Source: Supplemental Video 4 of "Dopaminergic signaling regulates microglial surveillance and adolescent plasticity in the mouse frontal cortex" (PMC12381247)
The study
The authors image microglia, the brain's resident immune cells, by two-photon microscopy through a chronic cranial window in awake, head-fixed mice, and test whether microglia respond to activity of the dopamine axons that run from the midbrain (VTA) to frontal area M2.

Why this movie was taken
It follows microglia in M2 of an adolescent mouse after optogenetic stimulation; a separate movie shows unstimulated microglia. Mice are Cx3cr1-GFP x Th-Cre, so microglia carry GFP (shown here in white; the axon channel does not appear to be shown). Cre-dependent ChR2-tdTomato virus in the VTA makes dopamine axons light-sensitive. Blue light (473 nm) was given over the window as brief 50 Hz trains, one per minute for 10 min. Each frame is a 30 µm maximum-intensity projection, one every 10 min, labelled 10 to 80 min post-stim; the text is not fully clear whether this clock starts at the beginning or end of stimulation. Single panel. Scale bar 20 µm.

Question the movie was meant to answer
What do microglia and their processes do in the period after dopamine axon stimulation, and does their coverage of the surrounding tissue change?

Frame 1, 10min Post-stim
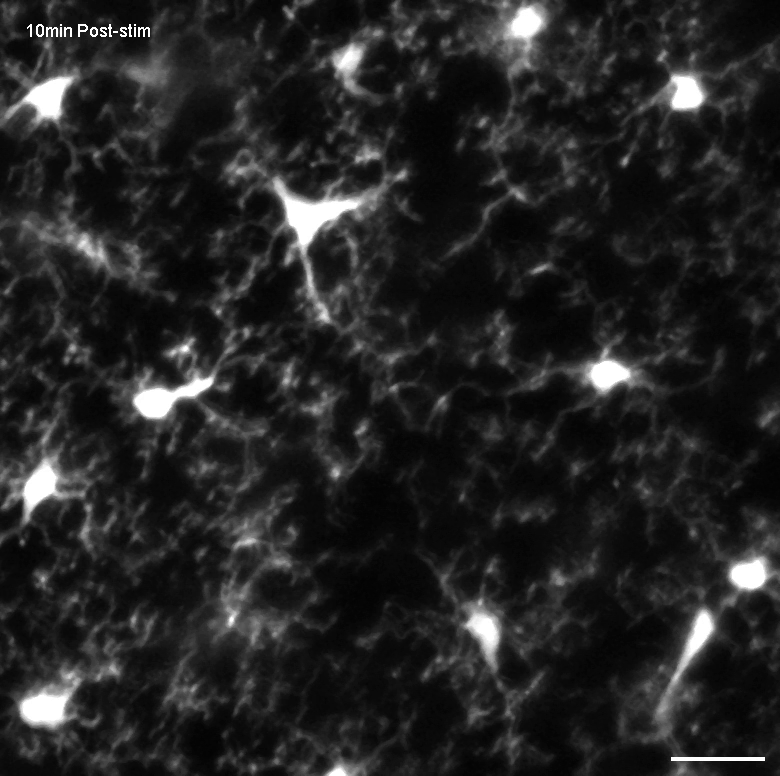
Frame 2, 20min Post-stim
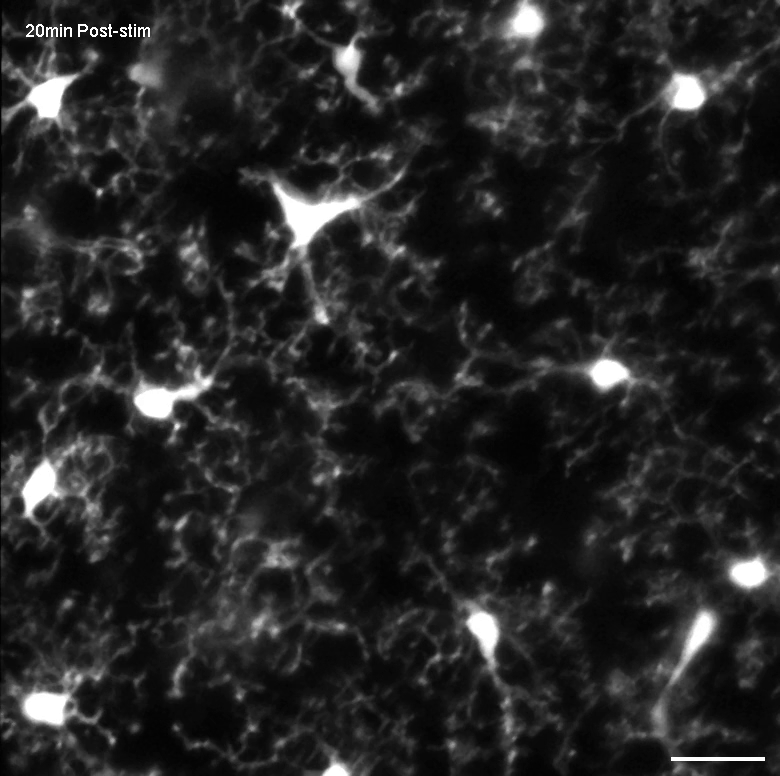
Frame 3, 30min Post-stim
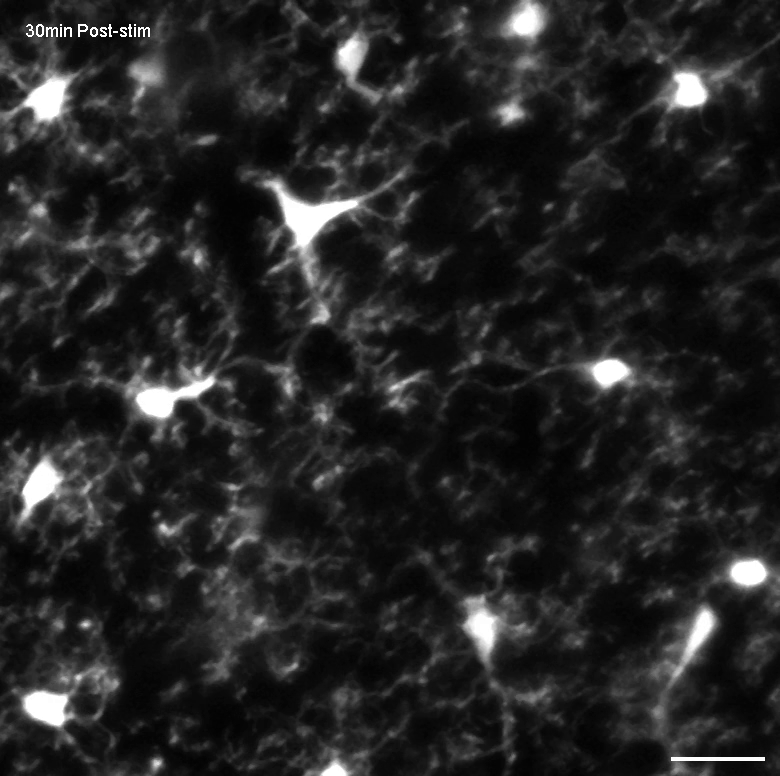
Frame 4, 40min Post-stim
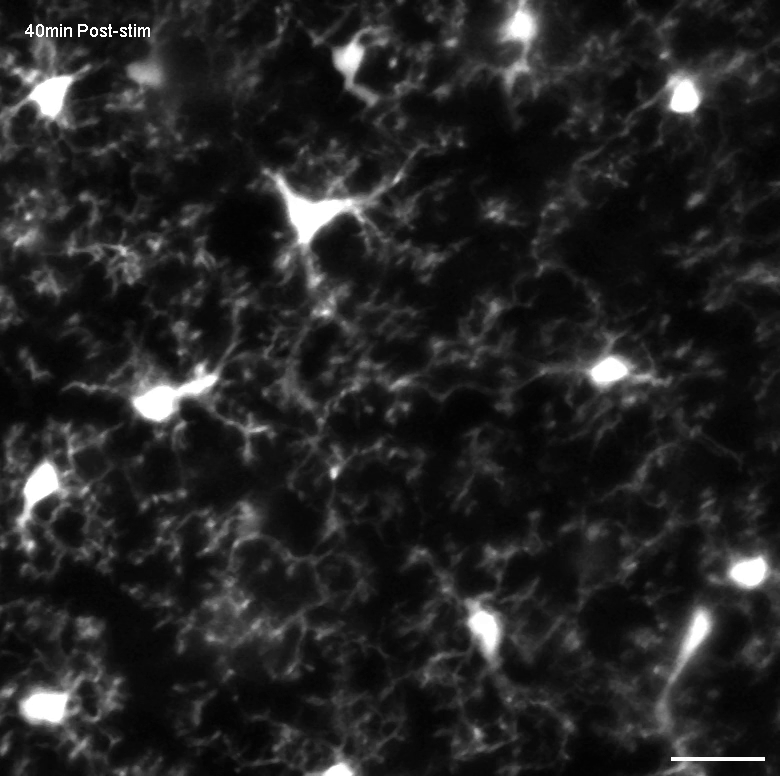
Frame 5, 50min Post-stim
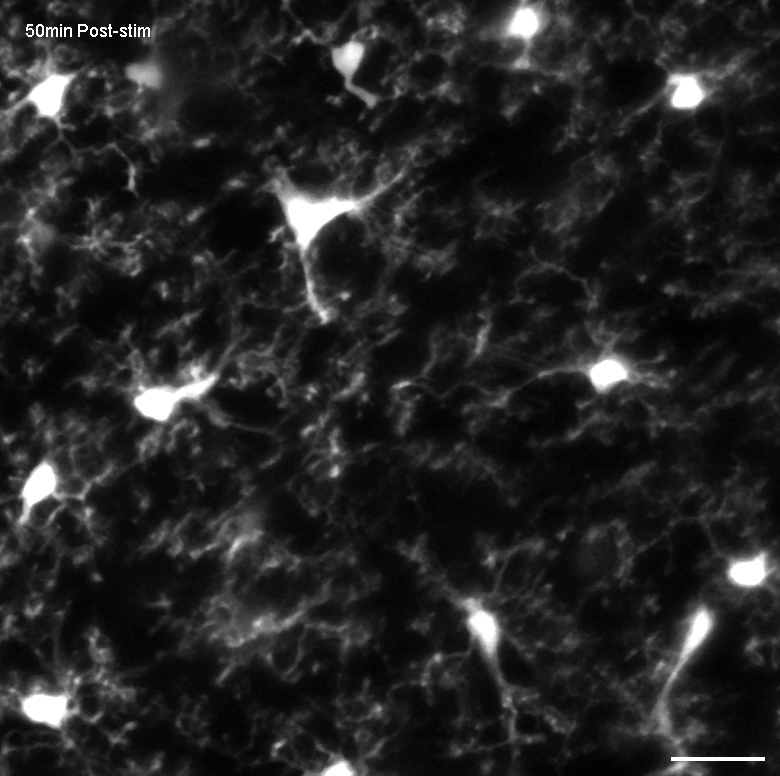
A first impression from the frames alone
A fixed microglial tip outlasts its own visible shaft and rests on the rim of a soma-sized dark space. Seen: the knob stays within about 1 µm of one site in all eight frames, although the shaft feeding it is broken at 40 and 80 min and beaded at 70. At 20-40 min, clearest at 30, the knob sits at the edge of a rounded dark space skirted by fine processes. Established: microglia form long-lived P2Y12-rich junctions on neuronal somata, and ordinary surveillance tips usually turn over in minutes. Inference: the knob could be an anchored contact on a neuron or on an unlabelled dopamine varicosity, with a shaft that thins and refills. If so, the stable unit is the tip rather than the arm. The partner is not visible, and depth shift could explain the shaft gaps.

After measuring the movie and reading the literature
A microglial swelling stays put for 70 minutes
One swelling on a brain immune cell's arm stays within about half a micrometre of the same spot in all eight images over 70 minutes while the arm feeding it fades and brightens; it may be a stable branching hub rather than a free tip anchored on a neuron, and a similar fixed swelling exists in a movie without stimulation.

The decisive test cannot be run: the z-stacks are not available, so depth, true shaft thinning and any contact partner remain unknown.

A three-pronged microglion sends one arm down to a bright knob. The first reader saw the knob hold still while its shaft broke, and proposed a tip anchored on a neuron. The fixity holds; the anchoring is not supported.

The knob was found in 8 of 8 frames, with 0.33 µm rms scatter and at most 0.56 µm displacement, with global drift below 1.4 px. Of 33-55 bright peaks per frame only two sites persisted through all eight; random shifts gave none.

The shaft varies. It is joined to the soma above chance in 7 of 8 frames, including 40 min, where it is thinned rather than cut; only at 80 min does it vanish into the neuropil. That is the last frame, so refilling after a real gap was not seen, and slice jitter in an awake mouse could make one.

Is it a tip? Fine processes appear to leave its far side, so a branch hub is likelier to me. But the support is modest. A first null, mixing different sites, made the recurring process look exceptional. A fairer one, following fixed sites, did not: 5 of 8 frames, equalled or exceeded by 7.6% of 669 sites. I have lowered the hub reading to 55%.

The dark space is ordinary. It exceeds the random-site 90th percentile in one frame of eight, its centre wanders, and it fills by 80 min; random bright points have equally dark neighbours. No neuron or axon is labelled.

Other movies give partial repeats. The unstimulated movie has a fixed swelling on a stout arm (0.39 µm rms), joined above the null in 7 of 8 frames, without a clear gap. The saline-plus-stimulation movie has a fixed knob (0.31 µm rms), but its link to the soma beats the null in 0 of 8 frames. So fixity repeats in 2 of 2, the full pattern in 0 of 2. Nothing ties it to stimulation.

The paper's figures for this experiment and its drug and light controls plot surveillance, volume and bouton contacts; the parts I read do not describe fixed swellings. The nearest paper opened, a review, reports somatic junctions lasting up to an hour, with the neuron seen. What is left here is one fixed swelling with a varying shaft, probably ordinary proximal-branch stability (established knowledge).

Weights: stable hub 55%, overlapping structure 20%, blunt arm end 10%, neuronal anchor 10%, dopamine varicosity 5%.

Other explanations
1. Another process or cell at a different depth, or stationary autofluorescent material, overlapping the arm: about 20%. For: 30 µm projection, separation at 80 min, unproved hub. Against: joined above the null in 7 of 8 frames. 2. Ordinary unanchored but long-lived blunt arm end: about 10%. For: fair-null result leaves distal processes unproved. 3. Anchored tip on a neuronal soma: about 10%. For: the frame 3 image; published somatic junctions last tens of minutes up to 1 h (review). Against: dark space ordinary, wandering and filling. No neuron label; cannot be tested. 4. Dopamine varicosity contact: about 5%. No axon channel; cannot be tested. For the shaft gap alone: jitter between slices in an awake mouse remains a serious alternative to real thinning. For it: local registration offset 1.7, -1.55 px in frame 4; one edge soma fell from 714 to 236 px between frames 6 and 8 while most others were stable. The Methods do correct 3D drift and bleaching. Display scaling cannot be tested absolutely (mean 36.2-36.5 and median 24 in every frame).

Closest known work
Nearest opened: PMC7840491 (review): microglia-soma junctions of Cserep 2020 last tens of minutes up to 1 h, against minutes for dendritic/synaptic contacts. Same: a site held for about an hour. Differs: the neuron is seen there; here no partner. The original was not found in searches. PMC12782555 (opened): somatic junctions as background; own data are body-to-body contacts of reactive cells in prion-diseased slices. PMC9946443 (opened): fine-process turnover of 60-70% with stable pixels in awake hippocampus; no hub or shaft measure. PMC4717304 (opened; review): activity-dependent bulbous endings in zebrafish tectum. PMC4634193 (opened) and PMC5783715 (opened): nothing on hub stability in the passages read. Left as new: only the description of one fixed swelling with a varying shaft. Stability of thick proximal branches is established knowledge to me, not located in a passage.

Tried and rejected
Went against my reading: the fixed-site null weakened the branch-hub evidence (from 0 of 2,000 in a check to 7.6%); the Video 9 counterpart is not joined to its soma above the null in any frame (0 of 8); Video 3's counterpart shows no clear shaft gap. Went against the first reader: dark space ordinary; 40-min break is only thinning. Excluded: chance re-detection; uniform lateral drift. Still open: slice jitter, other-depth overlap. Stimulation link: unsupported, one movie per condition, not comparable. Searches for hub stability found nothing closer.

